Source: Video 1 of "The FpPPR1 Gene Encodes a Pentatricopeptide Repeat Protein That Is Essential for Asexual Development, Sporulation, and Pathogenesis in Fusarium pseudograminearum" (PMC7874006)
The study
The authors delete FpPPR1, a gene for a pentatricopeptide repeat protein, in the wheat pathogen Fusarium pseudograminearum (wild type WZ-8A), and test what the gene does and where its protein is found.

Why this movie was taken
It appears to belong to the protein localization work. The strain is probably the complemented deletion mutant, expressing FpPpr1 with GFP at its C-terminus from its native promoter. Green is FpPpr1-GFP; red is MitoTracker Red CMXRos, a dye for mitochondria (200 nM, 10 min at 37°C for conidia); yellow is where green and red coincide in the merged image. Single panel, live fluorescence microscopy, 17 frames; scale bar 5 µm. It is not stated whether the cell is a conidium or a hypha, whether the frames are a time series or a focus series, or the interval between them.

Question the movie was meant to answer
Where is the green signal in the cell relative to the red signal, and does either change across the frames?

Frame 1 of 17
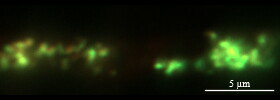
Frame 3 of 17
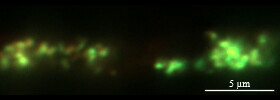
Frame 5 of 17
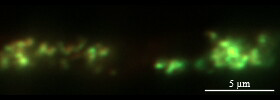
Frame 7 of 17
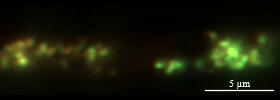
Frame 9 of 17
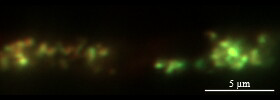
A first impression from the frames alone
FpPpr1-GFP per mitochondrion differs between the two sides of the gap at similar dye load. Seen: bodies on the cluster's side are GFP-rich relative to MitoTracker (about 1.6-fold in the earlier notes) and those across the gap are more even. The difference is present in frame 1 and persists as GFP fades by a similar share on both sides, so bleaching during the movie did not create it. Inference: mitochondria in one cell or hypha could differ in FpPpr1 content because two compartments express it differently, because import or turnover is local, or because mitochondria of different ages are mixing slowly. A protein serving mitochondrial gene expression could then be unevenly available. Uneven illumination, earlier exposure of one side, or autofluorescence on the cluster's side could mimic it.

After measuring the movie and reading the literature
Tagged mitochondrial protein is uneven along one hypha
In the one filament where it was seen, mitochondria on one side of an organelle-poor gap show about 1.6 times more GFP-tagged protein signal relative to a mitochondrial dye than those on the other side, but two other filaments show no such step and the cause, protein or dye, is untested.

What could not be tested comes first: no septum or nuclear stain, matrix-targeted red protein, untagged movie or raw channels exist, so the cause of the difference is open. It also fails to repeat: neither of the two other hyphal movies shows a step.

The supplement identifies this movie as a hypha of the complemented FpPpr1-GFP strain stained with MitoTracker Red. Its mitochondria lie in two stretches either side of a nearly empty gap of about 3 µm.

In this one hypha the observation stands. Median green:red is 1.84 right of the gap and 1.18 left in frame 1, 1.16 and 0.71 in frame 17. Without clipped bodies the fold is 1.66 and 1.68, and 1.57 and 1.56 after aligning the channels. At matched red the right is about 1.5-fold greener in every bin. A blind search puts the split in the gap at frames 1, 9 and 17, explaining 60-69% of the variance. The word 'all' is too strong: some bodies overlap, more so after local background subtraction.

Simple artefacts fit poorly. The ratio steps rather than slopes. Green fades to nearly the same fraction on both sides, where stronger excitation on the right should fade it faster. The bleachable green alone gives about 1.5-fold. Earlier exposure of the left cannot be formally excluded.

The interpretation is only partly supported. The ratio is not FpPpr1 per mitochondrion, because the dye depends on membrane potential. The paper's own wild-type hypha looks unequally stained across a septum, although red here is not lower on the right. No cross-wall is resolved in the gap, and Fig. 4B shows gaps between clumps without an obvious septum. Structures barely move compared with the other movies, so a stressed hypha is possible. Expression, import, turnover and age are all untested.

In the spore a 1.7-1.9-fold end-to-end difference fits a line as well as a step and is confounded by red background. In Videos 2 and 4 green rises with time, unexplained.

The paper reports co-localization and some cytosolic signal, not this difference; Fig. 4 shows uneven balance without comment. Unequal reporter and RNA content between hyphae and compartments is established in Aspergillus. What is left is one hypha with a mitochondrial gene-expression protein: a modest case of a known kind.

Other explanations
1. Uneven green illumination. Against: 1.6-fold step over about 3.3 µm, no clear slope within a side; fractional bleaching not faster on the right. Uneven detection or red illumination is tested only by step shape. About 5%.
2. Pre-bleaching of the left. Equal later loss cannot exclude it if decay is single-exponential; its edge would have to fall in the gap. About 5%.
3. Autofluorescence on the right. Against: similar bleaching, wild type blank of punctate green in Fig. 4. No movie control. About 5%.
4. Bleed-through, display scaling, saturation, focus or channel offset. Against: dR/dG 0.03-0.08; bleached green keeps the difference; aligning the channels keeps 1.57-fold. File is display-scaled, so the fold is approximate.
5. Lower CMXRos retention or potential on the right. Not excluded, about 25-30%. For: Fig. 4B wild-type hypha looks unequally stained across a septum; in Video 2 a neighbouring hypha is green with little red. Mildly against: red is not lower on the right.
6. Stressed or dead hypha. Not excluded: structures barely move here (frame 1 to 16 red correlation 0.95 vs 0.4-0.6 in Videos 2-4), frame intervals unknown.

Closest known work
Nearest: PMC6972715 (opened): Woronin-body plugging of septa blocks cytoplasmic mixing and keeps Aspergillus hyphae heterogeneous, with bimodal glaA-driven GFP. Same: unequal reporter level in connected hyphae. Differs: cytosolic reporter, whole hyphae, no mitochondria.
PMC5519613 (opened): Woronin bodies maintain inter-compartmental heterogeneity of cytoplasm (citing Bleichrodt 2012, not opened).
PMC3245611 (opened): neighbouring A. niger hyphae differ in RNA of all functional classes.
PMC7600787 (opened): syncytia review; no mitochondrial protein content per region in the passages read.
PMC2680654 (opened): regional differences of mitochondria within one cell, mostly animal.
PMC10917768 (opened): CMXRos depends on membrane potential and is not strictly mitochondrial.
PMC7874006: source paper.
Left as new: only that the ratio of a mitochondrial gene-expression protein to dye steps about 1.6-fold along one Fusarium hypha.

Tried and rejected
- Smooth gradient in x: step preferred, delta-AIC 8-10; slope within a side -0.11±0.11 per 100 px, log units.
- Faster bleaching on the right: not found.
- Saturation, crowding, channel offset: difference persists.
- Crosstalk into green: difference persists in bleached green.
- Septum in the gap: none resolved; block compression limits this.
- Repeat in Videos 2 and 3: none. Best splits give 1.06-1.75-fold but explain 5-12% of variance, against 60-69% in the main movie.
- Earlier idea that Video 3 repeats the clump difference: withdrawn. Two main clumps are equal (0.64, 0.64); the third is 0.54 in frame 1, 0.34 in frame 10, but dim with few pixels.
- Video 4 as a repeat: rejected, gradient with red background rising from 0 to about 14-36 towards that end.
- Video 2: neighbouring hyphae differ (green/red 29/20 vs 19/78 in frame 1), but green rises 2-3-fold in that movie, unexplained, so it is not a steady protein readout.

